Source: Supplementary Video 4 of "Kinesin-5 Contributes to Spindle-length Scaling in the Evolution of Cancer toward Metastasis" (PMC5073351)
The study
The authors compare human lung adenocarcinoma lines selected in vitro for invasion through Transwell chambers. CL1-0 is the parental, least metastatic line and CL1-5 the most metastatic. They examine spindle shape, spindle dynamics, chromosome segregation and cell migration in the two lines.

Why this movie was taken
It is the representative CL1-0 cell, paired with a CL1-5 movie; the supplement describes both as cells at prometaphase. No drug treatment is mentioned. Green is most likely GFP-tubulin (microtubules) from a stable line and blue Hoechst 33342 (DNA), as in the paper's other live spindle imaging; the legend does not state the markers. Single panel, DeltaVision microscope (probable). 130 frames, about 1 min apart, printed clock from 0 to about 2 h 9 min. Scale bar 25 µm.

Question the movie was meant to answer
In a CL1-0 cell, how do the spindle and the chromosomes behave over time during mitosis, and how long does each stage take?

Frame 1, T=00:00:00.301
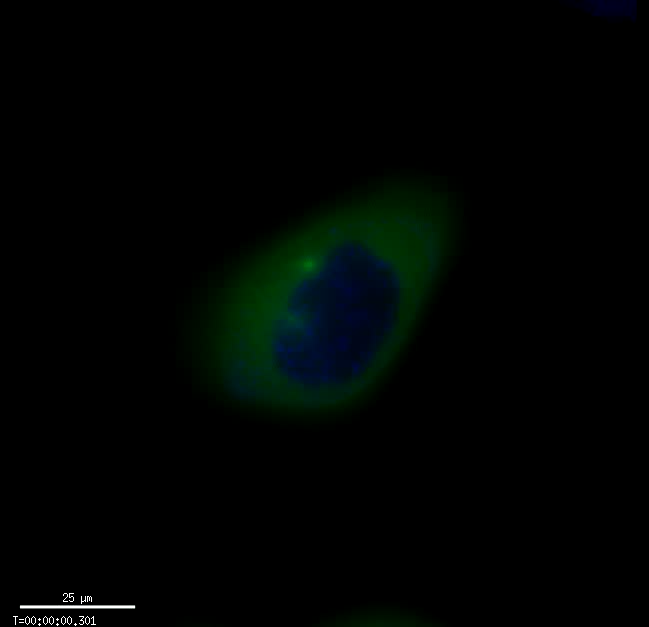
This CL1-0 lung adenocarcinoma cell is about to rebuild its microtubules into a spindle, but it still appears to be in prophase (or very late G2) rather than the prometaphase given in the supplement. The nucleus excludes the probable GFP-tubulin, which stays diffuse in the cytoplasm, so the nuclear envelope is probably still a barrier. The Hoechst-stained DNA fills a broad nucleus roughly 30 µm long and looks finely mottled, which fits early condensation, though the signal is too weak to resolve chromosomes. The cell is still elongated and has not rounded up.

A bright tubulin focus sits against the nuclear edge, most likely a centrosome that has begun to nucleate more microtubules. A fainter focus lies about 12 µm away in a nuclear indentation and may be its partner, already separating or slightly out of focus.

In human cells generally, motors such as kinesin-5 push the centrosomes apart. After envelope breakdown, microtubules capture kinetochores and align the chromosomes, and the spindle checkpoint delays anaphase until all are attached. The movie will show how faithfully and how quickly this parental, weakly metastatic line does this, for comparison with CL1-5. Envelope breakdown, when tubulin enters the nuclear space, should give the starting point for timing.

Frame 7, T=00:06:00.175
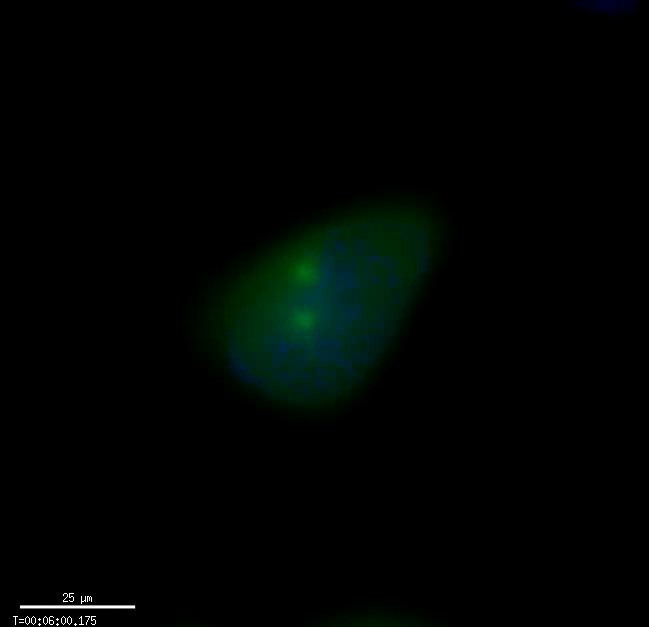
The cell breaks down its nuclear envelope and enters prometaphase. The nucleus still largely excludes tubulin at about 3 min, fills visibly at 4 to 5 min, and by 6 min matches the cytoplasm with no nuclear border left. I would time envelope breakdown at about 4 min, which means the movie began in late prophase. The Hoechst-stained DNA now appears as scattered clumps and short threads across the former nucleus, so the chromosomes are condensed but not yet gathered.

The faint second focus has brightened to match the first, supporting its identity as the partner centrosome, although a focus shift near 3 min probably contributes. Both foci broaden into small asters, as expected if mitotic kinases recruit more nucleating material. They sit on the same side of the chromosomes and have not separated further (about 12 µm apart, now 10 µm in projection), perhaps because they lost their anchorage to the envelope or tilted in depth. No bipolar spindle is visible yet, and the cell has rounded little.

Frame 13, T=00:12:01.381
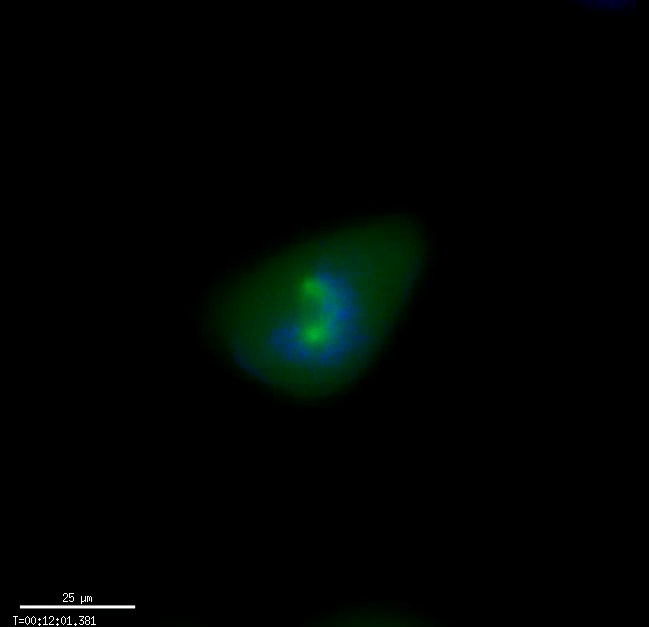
The asters are now capturing and gathering the chromosomes, and a short bipolar spindle is starting to form. The chromosomes drift inward from about 7 min and bunch fastest between 10 and 12 min, shrinking from a scatter spanning most of the cell to a crescent about 20 µm across, wrapped around the lower pole and along one side of the upper one. In human cells, kinetochore dynein pulls chromosomes poleward along microtubules. Contraction of actomyosin on envelope remnants may help here, but neither is labelled.

Both asters brighten, and tubulin now bridges them and reaches into the chromosomes, consistent with microtubules growing and being stabilised there. The poles stay about 10 µm apart in projection. The crescent opens away from the former nucleus, probably because both centrosomes began on one side of it. About 8 min after envelope breakdown, no metaphase plate exists. The cell has drawn in slightly, and faint Hoechst signal persists at its edge, perhaps uncaptured DNA or background staining.

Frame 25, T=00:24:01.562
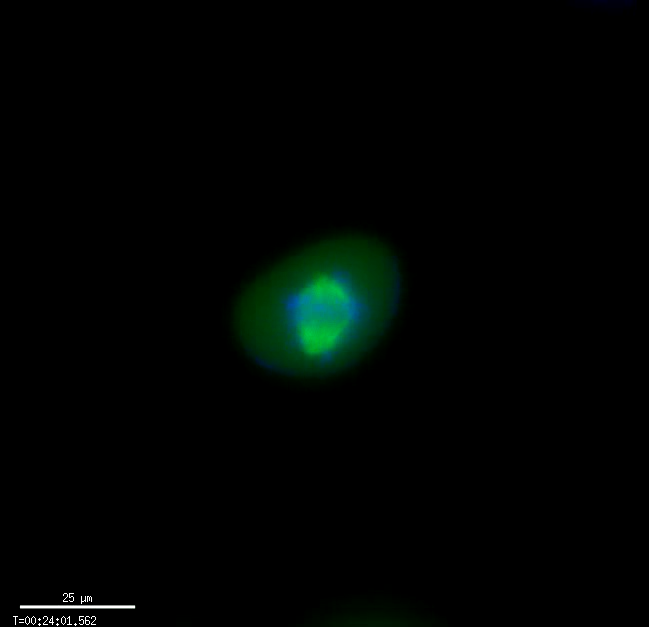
The cell builds a bipolar spindle and begins to congress its chromosomes to the equator, but it is still in prometaphase about 20 min after envelope breakdown. Between 12 and 16 min, tubulin fills the curved bridge between the asters, and by 19 to 20 min it forms a barrel. Microtubules are probably being added around chromatin and along existing fibres as well as from the centrosomes.

The one-sided crescent of chromosomes closes around both flanks by about 19 to 21 min, leaving less DNA over the middle of the spindle. The chromosomes then seem to ring its outside, resembling the prometaphase rosette of other human cells (PMC9101661), before they concentrate in a ragged equatorial band. In human cells, CENP-E and chromokinesins drive such congression. Small masses remain near both poles, so alignment is incomplete and would be expected to keep the spindle checkpoint active. The spindle reaches about 17 µm end to end, but most of this small gain comes after 22 min, as focus sharpens, so elongation is uncertain.

The cell shortens from about 48 to 36 µm as it rounds. The faint peripheral Hoechst signal moves in with the cell edge, favouring background over uncaptured DNA.

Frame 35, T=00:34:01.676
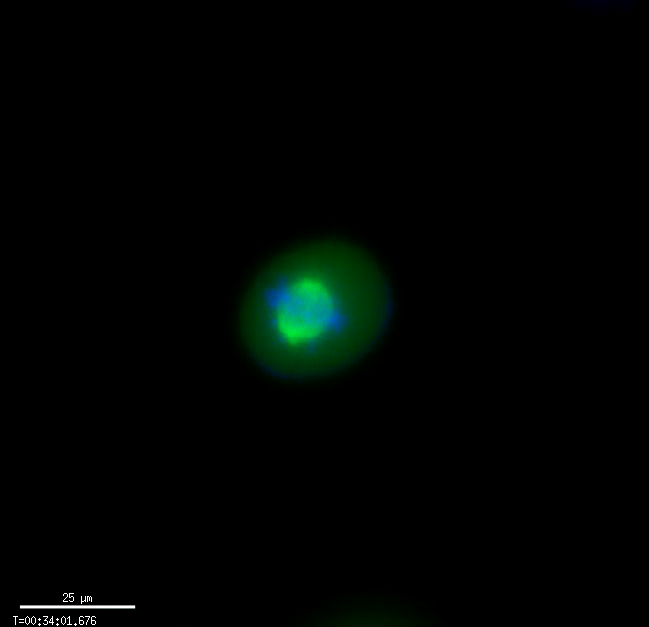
The cell is still in prometaphase about 30 min after envelope breakdown, with most chromosomes in an equatorial band but some not yet aligned. The mass beside the upper pole dwindles after about 29 min and is no longer distinct by 34 min, so those chromosomes have either congressed or moved out of focus; nothing here decides between them. Small masses persist beside the lower pole, and thick clumps project from both ends of the band beyond the spindle. Any unattached kinetochores among them would keep the checkpoint on, and no sister separation is visible.

The spindle remains bipolar but becomes stubbier, shortening from about 17 to 15 µm at nearly constant width. Tilting in depth could explain this, as could a changed balance of forces along the microtubules. It also turns by roughly 10 to 15° together with the chromosome band and shifts a few micrometres across the cell, probably through cortical dynein pulling on astral microtubules, though neither is resolved. The cell continues rounding, to about 33 µm long.

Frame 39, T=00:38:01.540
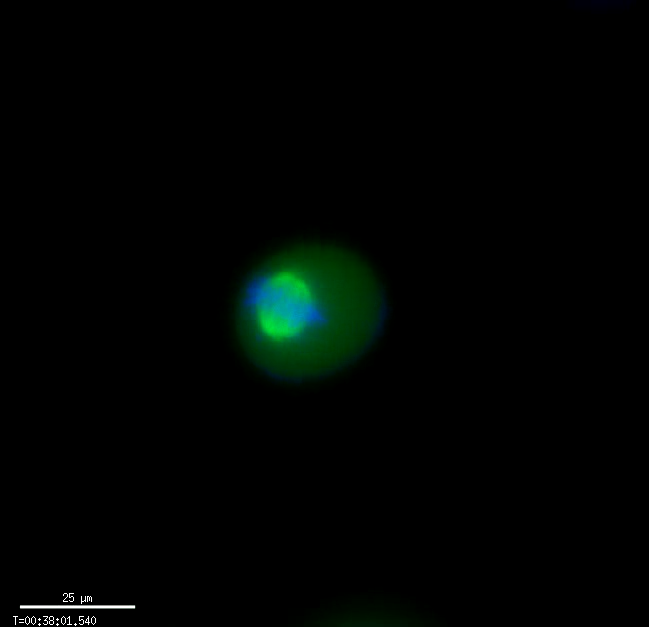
The cell is drawing its remaining visible stray chromosomes toward the equatorial band, moving into late prometaphase about 34 min after envelope breakdown. Of the small masses beside the lower pole, one fades by about 37 to 38 min and the other leaves only a faint trace, so those chromosomes have probably congressed, though leaving focus is possible. Other stray chromosomes could also lie out of focus. The clumps at both ends of the band now merge more smoothly with it, but they still spread beyond the spindle and the band is thick, so a tight metaphase plate has not formed. No sister separation is visible, as expected while the checkpoint waits for attachment.

The bipolar spindle holds its length at about 15 µm but travels roughly 4 µm sideways, along the band's direction, at about 1 µm/min after 35 min. The chromosomes move with it, bringing one end of the band close to the cell edge. The cell itself shifts much less, so the spindle is becoming off-centre, probably through unequal cortical pulling on astral microtubules.

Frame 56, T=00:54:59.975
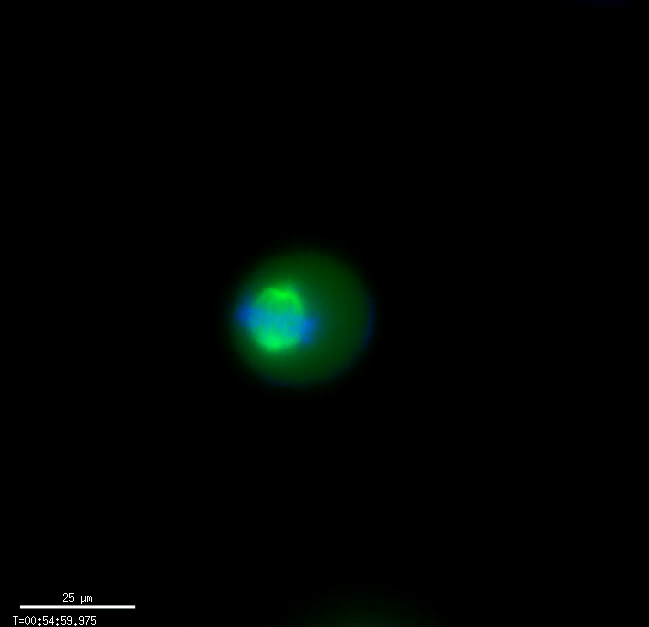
The cell still has at least one chromosome stranded beside the upper pole, so it is not yet in full metaphase about 51 min after envelope breakdown. DNA beside the lower pole is gone by 41 min and the main band is narrowest near 42 to 44 min, which looks like metaphase. At 45 min, however, a small Hoechst spot appears about 7 µm off the band, at the upper pole's flank, and persists to 55 min. It appears in one step as focus sharpens and sits where the earlier upper-pole mass faded, so it was probably present all along. In human cells, such polar chromosomes align late and keep the checkpoint active until they attach properly (PMC9101661). That makes them a likely reason for the delay here, though kinetochores and checkpoint are unlabelled and imaging light could add to it.

DNA also spreads along the spindle flank facing the cell centre at 45 to 49 min and is mostly a clump at the band's end by 55 min, perhaps through congression, perhaps through rocking in depth. No paired DNA masses are visible.

The bipolar spindle dips to about 13.5 µm and recovers to about 14 µm. It stays off-centre while the cell becomes nearly circular.

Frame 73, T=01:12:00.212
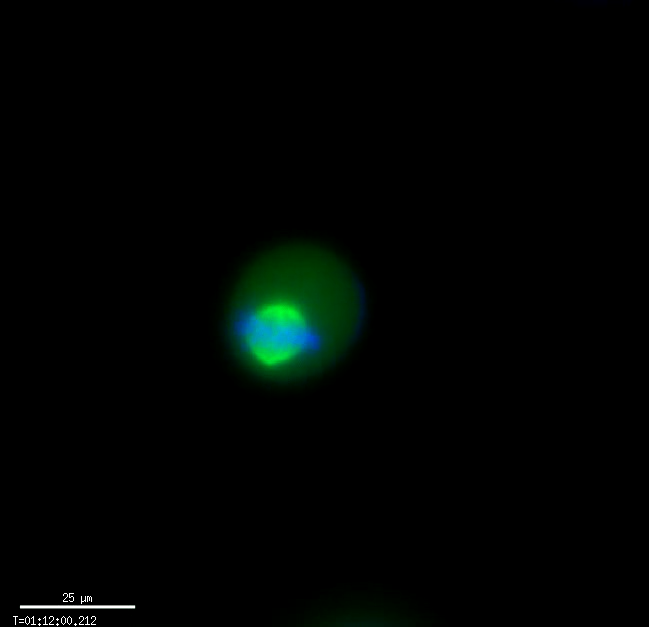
The cell loses sight of its polar chromosome but is still held before anaphase about 68 min after envelope breakdown. The Hoechst spot beside the upper pole stays distinct until about 63 min, fades from 64 to 66 min and leaves only a trace by 70 min. It has probably joined the band, which narrows over the same minutes, although its movement inward was not seen and loss of focus remains possible. Near 69 to 72 min some DNA still hangs off the band's cortex-facing end toward the lower pole, so alignment is not quite complete. No paired DNA masses or sustained spindle elongation appear, so sister chromatids probably remain joined while the checkpoint, unlabelled here, restrains separase.

The spindle moves almost as a unit, now along its own axis, travelling about 3 µm toward the lower pole after roughly 61 min, at about 0.3 µm/min. That pole tapers and comes to within about 5 µm of the cell edge, while spindle length stays near 14 µm. Because the cell outline does not follow, unequal cortical dynein pulling on astral microtubules is a likely cause, though neither is resolved. The spindle is thus not centring yet.

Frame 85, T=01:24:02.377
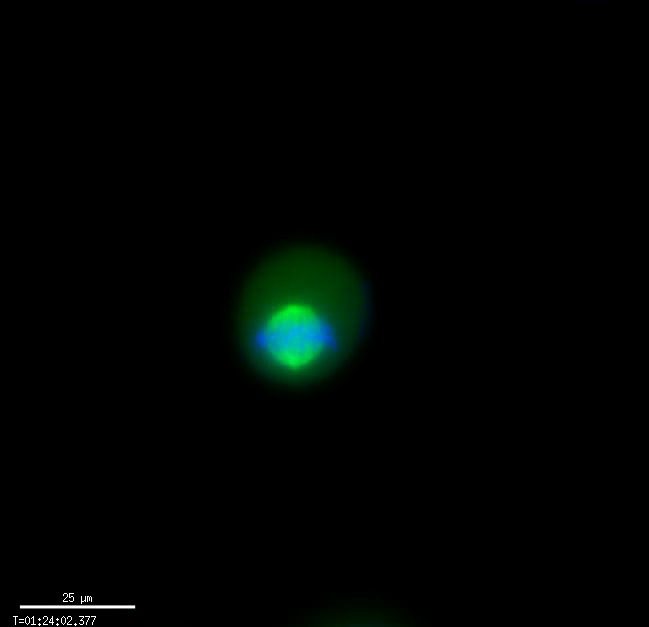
The cell brings its chromosomes into the tightest plate yet, about 74 to 79 min after envelope breakdown, while the spindle swings round and moves partly back toward the cell's midline. The DNA hanging off the cortex-facing end joins the band by about 77 min. From then to 83 min the band is narrow, about 5.5 µm across, with no stray DNA in view, so this is the clearest metaphase so far. At 84 min it looks broader and one end hooks toward the lower pole, but this comes with an abrupt focus change, so true loss of alignment is doubtful. Separase presumably stays restrained, as no sister separation is visible.

The spindle and band rotate together by about 15 to 20°, mostly between 74 and 81 min, and drift about 3 to 4 µm along the band's direction. About half of that drift is shared by the cell itself. The cortex-facing end thus pulls clear of the cell edge. Changing cortical pulling on astral microtubules probably drives this, but along its own axis the spindle stays off-centre, with the lower pole 4 to 5 µm from the edge.

The spindle holds about 14 µm, suggesting balanced internal forces.

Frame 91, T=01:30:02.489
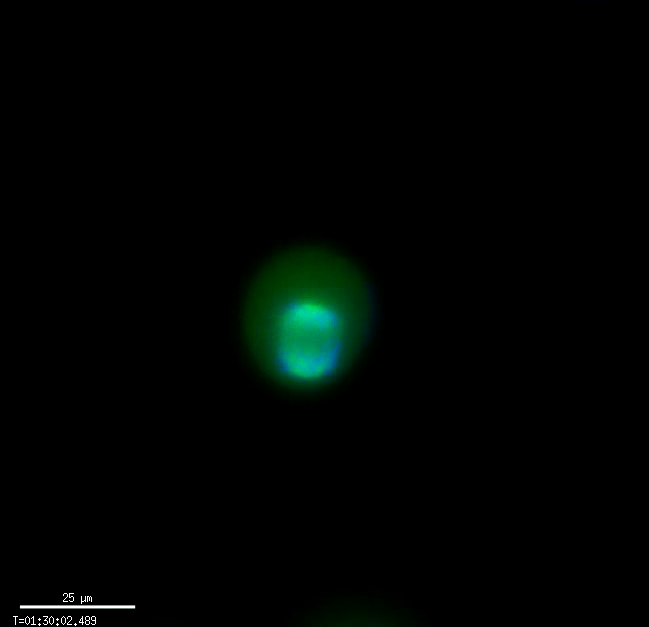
The cell finally enters anaphase, about 84 min after envelope breakdown, and pulls its chromosomes into two sets. Until about 87 min there is still one band, slightly thicker each minute as its hooked end draws in. Its width along the spindle nearly doubles by 88 min; two masses are distinct by 89 min and lie roughly 10 µm apart by 90 min. This pace fits abrupt cohesin cleavage by separase after the checkpoint is satisfied, though neither is labelled. Stray DNA was last visible about 10 min earlier, an interval that fits checkpoint release after the final chromosomes attach.

The DNA closes on the poles, while the spindle lengthens only from about 14 to 16 µm. Most of the separation is thus anaphase A, with kinetochore fibres shortening as their ends depolymerise. The two poles move outward by similar amounts, about 1 µm each, so elongation is roughly symmetrical although the lower pole starts much nearer the cortex. Tubulin remains across the midzone.

DNA trails from the lower set along one flank almost to the equator, perhaps long arms or a lagging chromosome. The cell shows no furrow yet.

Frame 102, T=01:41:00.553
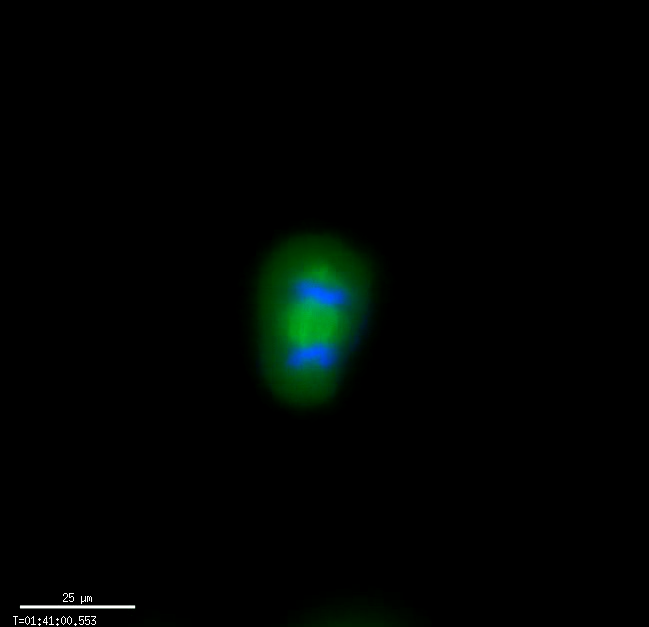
The cell completes most of its chromosome separation and prepares for cytokinesis. The two DNA sets move from about 10 to 13 µm apart by roughly 94 min, then change little, so the fast phase lasts only about 6 min. The trailing DNA draws into the lower set over the first few minutes, favouring long arms or a slow chromatid; no bridge is visible.

Tubulin fades around the lower pole and fills the space between the DNA sets, where lengthwise streaks appear. This suggests kinetochore fibres are disassembling while antiparallel microtubules bundle into a central spindle, perhaps through PRC1 and kinesin-4.

The cell lengthens from about 32 to 39 µm and narrows, especially after 96 min. Both ends extend by similar amounts, so the cell's midpoint hardly moves, while the spindle travels back about 3.5 µm. This brings a midzone that was nearly 5 µm off-centre almost to the middle. The spindle is therefore being moved inside the cell rather than the cortex growing past it on one side. Dynein is a plausible puller, because human cells recruit it with NuMA to the cortex in anaphase (PMC6037482), though neither is labelled. One flank flattens, perhaps an early one-sided furrow, but no clear ingression exists.

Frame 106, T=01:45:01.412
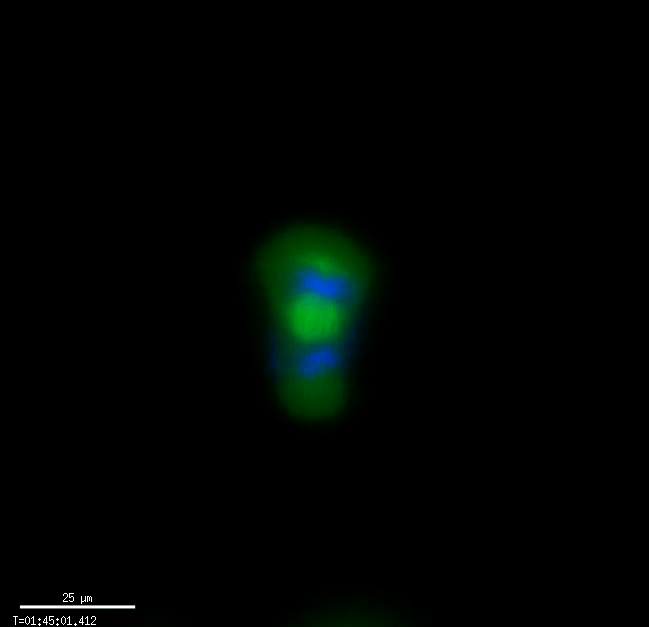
The cell resumes separating its chromosomes while its flanks begin to draw in for cytokinesis. After the pause I noted from about 94 min, the DNA sets move from about 13.5 to 16.5 µm apart at roughly 0.7 µm/min, so separation has a second, slower phase. The cell lengthens in parallel, from about 39 to 44 µm, which fits anaphase B: probably antiparallel microtubule sliding together with extension of the polar cortex.

The midzone tubulin rounds into a compact, streaked bundle and pulls clear of the lower DNA set, suggesting a consolidating central spindle. In human cells, centralspindlin there recruits Ect2, which activates RhoA and the actomyosin ring; none of these is labelled.

Both flanks now slope inward, so the earlier one-sided flattening has become two-sided. The narrowing lies nearer the lower DNA than the midzone, and the lower half is narrower, about 15 against 26 µm, so ingression is early and uneven. The lower DNA dims, perhaps by decondensing or leaving focus.

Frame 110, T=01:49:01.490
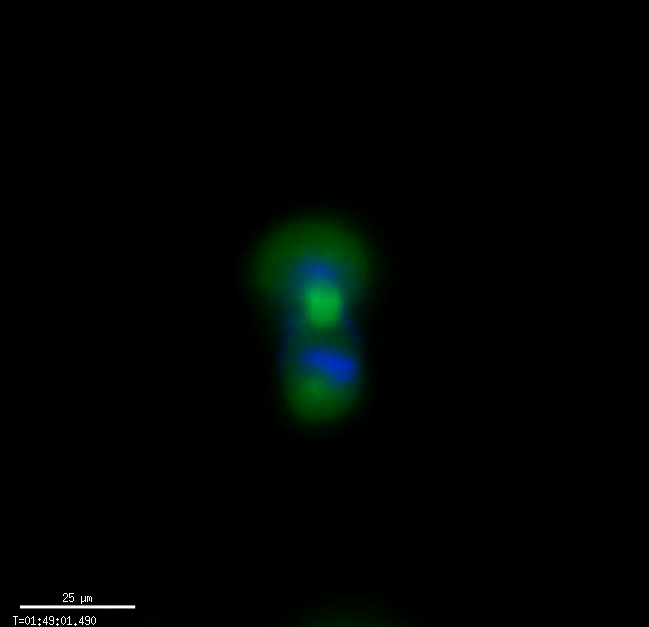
The cell begins clear furrow ingression, about 21 min after anaphase onset. Its sloping flanks sharpen into a waist at the lower part of the midzone bundle, most rapidly after 48 min past the hour, while the lower half swells from about 15 to 18 µm wide. The narrowing I placed nearer the lower DNA thus now coincides with the central spindle, where a RhoA-driven actomyosin ring would be expected. The tubulin bundle narrows from about 10.5 to 8 µm, probably because the ring squeezes antiparallel microtubules together.

The DNA sets separate from about 16.5 to 20 µm, close to 1 µm/min, while the cell lengthens only slightly, so anaphase B continues largely through spindle elongation. The upper set and bundle shift upward together.

The lower DNA brightens again with a tubulin focus beside it, as the upper set and its focus dim. This favours tilting in depth over the decondensation I suggested. No DNA bridge is visible.

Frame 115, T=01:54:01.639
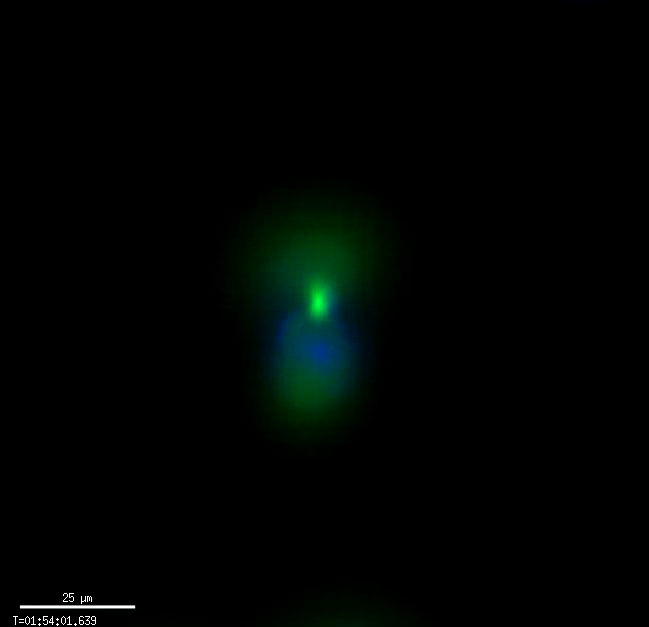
The cell drives its furrow deep, compressing the central spindle toward a midbody about 26 min after anaphase onset. The tubulin bundle narrows steadily from about 8 to 4 µm while staying about 9 µm long, and the lower daughter's shoulders curve in toward it. This fits an actomyosin ring, unlabelled here, closing around antiparallel microtubules and packing them together. The narrowing continues on both sides of an abrupt focus change at about 52 min past the hour, so it is real, whereas that change probably adds to the sudden brightening. A narrow cytoplasmic connection probably remains, so abscission is still ahead.

Chromosome separation shows no further gain between 49 and 51 min, holding near 20 µm, so anaphase B has probably ended or nearly so. During those minutes the lower DNA set tilts more steeply. Afterward both sets blur, so their rounder, fainter look cannot be read as decondensation, and a fine DNA bridge cannot be excluded, though none is visible.

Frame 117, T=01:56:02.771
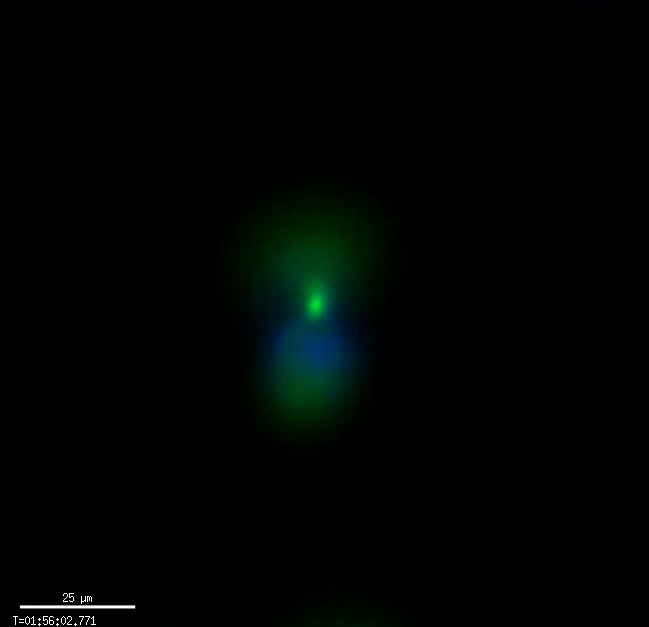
The cell is compacting its central spindle further into a midbody-like bundle, about 28 min after anaphase onset, and the two daughters most likely remain connected. The tubulin bundle shortens from about 9 to 7 µm, mainly because the end facing the upper daughter fades. It narrows only slightly, to just under 4 µm, so the fast squeezing by the furrow is slowing. This fits microtubules outside the antiparallel overlap disassembling while the bundled core persists, as in other human cells, where PRC1 and centralspindlin hold that core together.

The bundle also dims steadily, but the DNA blurs further over the same minutes, so continued focus drift could explain the dimming and some of the shortening. The bundle has no visible break or dark central gap, so there is no evidence of abscission, which in human cells usually follows an hour or more later. Neither daughter clearly changes shape, and nuclear reassembly cannot be judged from the blurred Hoechst signal.

